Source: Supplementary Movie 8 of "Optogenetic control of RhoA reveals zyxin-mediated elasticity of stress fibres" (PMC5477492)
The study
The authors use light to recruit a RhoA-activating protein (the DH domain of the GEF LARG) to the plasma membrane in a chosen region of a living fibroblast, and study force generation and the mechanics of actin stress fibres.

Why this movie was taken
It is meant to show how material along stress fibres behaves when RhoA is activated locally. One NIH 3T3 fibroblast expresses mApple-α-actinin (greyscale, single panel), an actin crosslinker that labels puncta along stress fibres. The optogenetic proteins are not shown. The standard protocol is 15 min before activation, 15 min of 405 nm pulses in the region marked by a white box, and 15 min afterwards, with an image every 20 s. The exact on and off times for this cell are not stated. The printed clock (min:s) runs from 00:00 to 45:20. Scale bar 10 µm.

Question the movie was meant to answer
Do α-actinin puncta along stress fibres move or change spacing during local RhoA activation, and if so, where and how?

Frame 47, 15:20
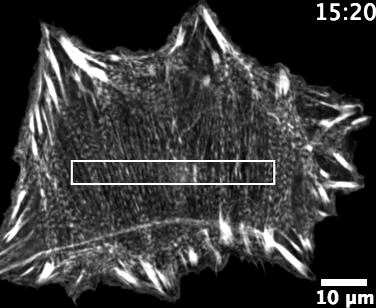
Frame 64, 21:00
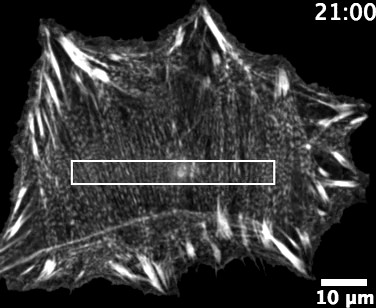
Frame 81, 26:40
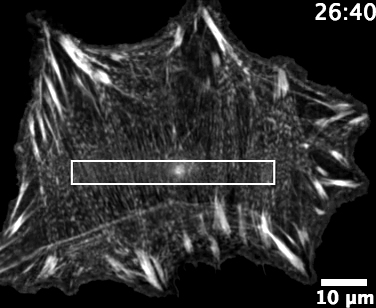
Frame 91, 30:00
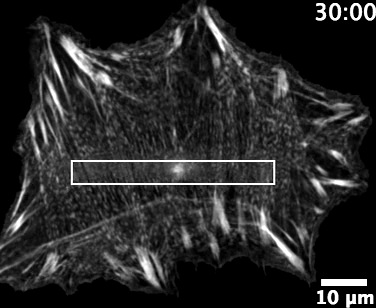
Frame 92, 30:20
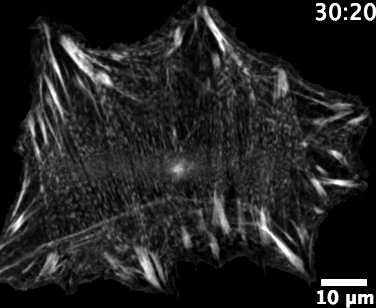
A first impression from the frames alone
The late one-way drift may be recoil of stretched outer fibre segments that drags a still-shortened band and slipping lower adhesions. Seen: during the box, the far ends of fibres on the flank away from the toothed margin lengthen while the band shortens. After light-off the material above the band, the central focus, the arch and the large lower wedge all move toward the upper corners, which hold. By 45:20 the tracked upper patch is back near its 15:20 position, yet the band regains less than a tenth of its length. Geometry: if the upper anchors are fixed and everything moves toward them, the outer segments must be getting shorter. Inference: the outer segments act as springs that return, while the band is remodelled and the lower adhesions yield. Elastic recovery and permanent change would then sit in different parts of the same fibre, and 'shared transport' and 'elastic recoil' would be one process. Resting creep in the same direction on the toothed-margin flank is the main rival.

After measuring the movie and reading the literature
Stretched fibre ends shorten; the squeezed band does not
In this one cell, when the light goes off, fibre ends on the firmly held side shorten again while the squeezed middle stays short, but the lower edge also pulls itself in, so the late upward drift is not simply the rebound of the stretched ends.

First, what went against a general claim: the complete pattern was seen in one cell, on its left fibres, and in none of three other 3T3 cells. There is no unlit or patterned-adhesion control, so mechanism is untested.

During RhoA activation the fibres shorten inside the lit band and are pulled toward it from both sides. At the top, adhesions barely move, so the fibre between them and the band has to lengthen: on the left from 16.3 to 18.5 µm. At the bottom, adhesions were sliding inward before any light, and that side moves inward almost as a block at about 0.3 µm/min.

After light-off, motion above the band reverses within 2-3 min, close to the 158 s relaxation constant in the Supplementary Note. The left upper segment then shortens to 15.9 µm, and its tracked patch ends within about 0.4 µm of its 15:20 position. The band regains about 3% of its lost length. The first reader's observation is right for this cell. A known-warp control supports the tracking, less well beside the band.

The interpretation is half right. On the left, resting length was stable, so creep cannot be the cause. On the right, resting shortening was already 1.8 µm per 15 min, against 2.2 after light, so creep explains most of it. One-flank reversal recurs in 2 of 3 other 3T3 cells and is absent in the one zyxin-null cell. Stretch then shortening recurs in 2 of 3; Movie 3 shortened without prior stretch. The band regained 26% and 50% in the two cells where it could be followed, so a permanently short band is not general.

Recoil dragging the lower adhesions does not fit here. At y 245-260 lower material travels 2.5-3.9 µm while the band and upper patch travel 2.1-2.8, and late on the left it moves at 0.40 against 0.16 µm/min. What is dragged cannot outrun what drags it. In Movie 3 the lower side does not outrun the upper, so drag is not excluded there.

Nor does the upper segment behave as a simple spring: its speed stays near 0.15 µm/min as it passes the starting length, and the most stretched pieces stay long (tentative).

The source paper, the nearest work opened, already gives the core: strained outer regions recoil, zyxin is needed, the original state is not fully reached, and mean flow after light-off is mostly one-way. What remains new is a separate account of outer and band lengths in one cell. Several panels were black, and Figs 1-3 were not opened.

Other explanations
1. Resting creep only (about 10% for the whole; likely most of it on the right). For: right upper segment shortens 1.8 µm before light and 2.2 after. Against: left -0.06 before, -2.7 after.
2. Recoil alone dragging band and slipping lower adhesions, as proposed (about 15%). For: fixed top, shortening upper segment, passive band; in Movie 3 lower material does not outrun upper, so drag stays possible there. Against, here: lower material moves farther than what is said to drag it and slid before light.
3. Active or prestress-driven shortening of the upper flank as the main cause (about 30%). For: constant speed, shortening past the starting length, left pieces y 86-108 stay 1.29 and 1.12 times long while y 108-141 shrink to 0.73-0.84, and Movie 3's shortening without stretch. Against: wide spread (IQR up to 0.5), static adhesions in the same windows, and the paper saw no distal myosin gain.
4. Stage drift or tracking artefact (<3%): anchors still, flanks move oppositely during light, warp control recovered.
Rivals 1-3 can coexist, so probabilities overlap.

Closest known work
Nearest, opened: PMC5477492 (the source): same recoil, strained outer regions and zyxin dependence. Left as new: outer and band lengths measured separately in one cell, and the lower side moving on its own. Also opened: PMC3749209: spontaneous local elongation sites on stress fibres repaired by paxillin/zyxin; same kind of local strain, no optogenetic band, and retraction there follows a break. Found by search only, not opened: PMC9989885 and PMC10511242 (optogenetic RhoA on patterned cells), PMC5309899 (optogenetic force control), PMC11217342 (optogenetic KANK1 making adhesions slide), PMC11347286 (review of crosslinkers in stress fibres).

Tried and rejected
Stage drift, repeated frames, box-line artefacts. Tracking bias, by synthetic warp. Resting creep as full cause: rejected on left fibres, not on right. Column test that more stretch gives more recoil: r=0.75 left with gain + and loss -, so more stretch went with less shortening; r=-0.12 right; no support for a simple spring, though windows overlap. Generality of 'band stays short': came out against (0 of 2). Generality of 'stretch then shorten': 2 of 3, failed in Movie 3.

